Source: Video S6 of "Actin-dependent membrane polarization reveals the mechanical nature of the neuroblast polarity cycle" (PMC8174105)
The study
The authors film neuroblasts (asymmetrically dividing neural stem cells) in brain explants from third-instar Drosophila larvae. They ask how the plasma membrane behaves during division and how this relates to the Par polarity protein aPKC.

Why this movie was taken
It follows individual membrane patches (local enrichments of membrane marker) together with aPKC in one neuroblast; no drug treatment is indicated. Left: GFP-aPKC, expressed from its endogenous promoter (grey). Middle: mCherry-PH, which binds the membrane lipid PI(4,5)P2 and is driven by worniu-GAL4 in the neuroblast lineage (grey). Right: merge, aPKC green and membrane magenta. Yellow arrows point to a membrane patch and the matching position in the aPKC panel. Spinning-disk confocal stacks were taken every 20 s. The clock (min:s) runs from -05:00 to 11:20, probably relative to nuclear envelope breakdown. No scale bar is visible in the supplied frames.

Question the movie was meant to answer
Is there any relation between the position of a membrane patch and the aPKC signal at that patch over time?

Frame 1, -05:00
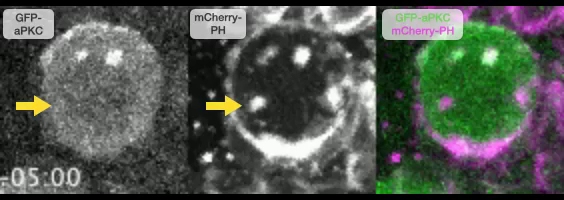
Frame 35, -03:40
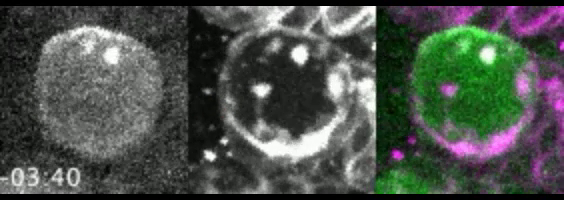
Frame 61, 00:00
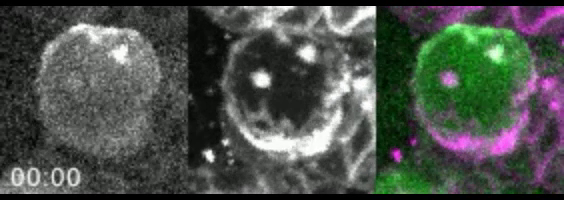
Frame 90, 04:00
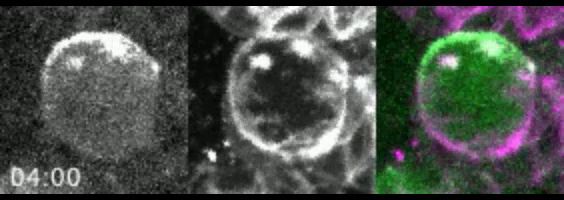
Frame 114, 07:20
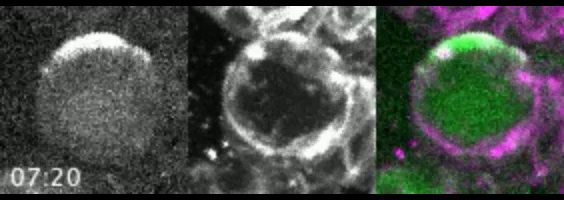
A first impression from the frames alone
The two membrane patches repeatedly draw together and spring apart, reporting reversible shortening of the cortex between them. Seen: judged by eye on the contact sheets, the patches are far apart at -04:00, -02:20, -00:40, 01:40, 03:20 and 05:00. They are clearly closer, often by a quarter or more, at -03:20, -01:40, 00:20, 02:20 to 02:40 and 04:20, when folds cover the face. They move in opposite directions, each toward the other, so drift, in-plane rotation or tilt of a rigid cell does not explain it easily. Inference: the cortex between them contracts and relaxes about every two minutes, and the separation acts as a strain gauge. This goes beyond the notes, which described only folds, flank sway and movement of one patch. One loophole is that patches on opposite faces of a projected cell would also move oppositely if the cell turned about its apical-basal axis.

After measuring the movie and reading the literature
Stem cell surface squeezes and relaxes rhythmically
In one dividing fly neural stem cell, two bright membrane spots are drawn together and let apart about every two minutes as the visible cell surface rhythmically converges and spreads, very likely an example of actin-driven surface pulses already described in these cells.

What cannot be tested comes first: there is no 3D stack, no actin marker and no drug in this cell, and the DMSO cell shows no pulses, so it is no use as a vehicle control.

As this neuroblast enters mitosis its visible face squeezes and relaxes about every two minutes. Tracking confirms the first reader: separation of the two patches swings between, for example, 75 and 45, 66 and 42, 61 and 41, and 59 and 36 px, closing 27-41% at first and 17% later, with a peak at 115 s. All 11 named far and near times agree. Optical flow, computed without the tracks, shows the whole face converging and spreading at 115 s (power 0.79 against 0.33 shuffled) and following the separation with r 0.86. Rotation with the patches on opposite faces fails because the apical patch also moves vertically in phase and motion is centripetal. Surroundings are still and width changes about 1%; height was not measured well, so stretching in z is not excluded.

Does it repeat? Strong pulses appear in 2 of 5 other neuroblasts, with a 75 s period. S5 has only weak irregular ones, S3 and DMSO none clearly, though the measurement recovers injected pulses in 5 of 5 segments. In 2 of 2 LatA cells pulsing goes: in one it drops within a time point or two of the label, in the other it was already fading and ends as Lifeact falls. This supports an actin requirement in those cells; for the cell in this movie it remains inference. Actin peaking at compression may be crowding.

The source paper does not report it. Fig 3E shows this cell for aPKC only, and Figs 1, 2 and 4 and the text contain no pulse. The same laboratory's PMC8641948 does report neuroblast actomyosin pulses that compress cortex toward the cell centre. The phenomenon is therefore known. What is left is a period and projected strain from membrane spots, and pulses lasting past clock zero in one cell (divergence sd 0.149 from 00:00 to 06:40), against none in S5 over the same stage.

Whether the arrowed patch climbs mainly during compression is unsettled: in the image frame p is 0.036 but circular shift ranks it 6 of 36; relative to the cell top it is stronger, but that edge moves with the pulse. 3D tracking with a myosin marker would decide.

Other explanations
1. Rigid rotation about the apical-basal axis with patches on opposite faces, about 5%. For: opposite x motion. Against: cannot give the in-phase vertical motion of the apical patch or whole-face convergence.
2. Whole-cell elongation in z, about 8%. For: would make everything converge. Against: width at patch level varies about 1% while separation falls 27-41%. Height was not measured well and there is no 3D, so not excluded.
3. Pulling by progeny or glia as sole cause, about 5%. For: progeny folds sweep over the face with each closing. Against: the source paper argues for cell autonomy, and neuroblast pulses are known. Untested here; LatA would stop this too.
4. Focus, drift, repeated frames or display scaling, about 2%. Against: regular clock, still surroundings.

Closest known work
Nearest: PMC8641948 (Oon and Prehoda, eLife 2021), opened, most of Results and Discussion read, its videos not seen. Same: neuroblast cortical actomyosin pulses, often equatorial, regular near mitosis, with the pulsing cortex compressed toward the cell centre and low-actin areas displaced outward. Differs: actin and myosin rather than membrane spots; no period or strain found in what I read; pulses are said to become regular, more continuous apical movement near NEB. Left as new: a period and projected strain from membrane spots, and, in one cell, reversible compression after clock zero.
PMC13035065 (2026), passages opened: pulsatile F-actin in interphase and early prophase, stable apical accumulation around NEB; no membrane strain.
PMC6524966 (2019), keyword search: no pulses in the returned passages.
PMC10331462 (2023), keyword search: apical protrusions; rotating actin waves mentioned for HeLa only.
PMC13281794, abstract only: periodic mitotic cortical waves in mast cells.

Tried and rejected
GFP-threshold outline area and height clipped or jumped; replaced by half-height edges, of which mid-right and bottom stayed unreliable. First stepwise-climb test was circular; replaced, with mixed results given above. First S3-S5 discs were misplaced, moved. S4A LatA segment first included a scene change; remeasured. My earlier statement that S4A pulses stayed large to the end of the pre-drug segment was wrong: they drop at about frame 123, one or two time points before the label is clearly visible. S4 was decoded every second frame, so a time point may be lost occasionally. A wave travelling round the equator was considered; not established. S5 -21 to -8.7 min also passes the shuffled level at 50 s but with sd 0.019, too small to count as the same thing.

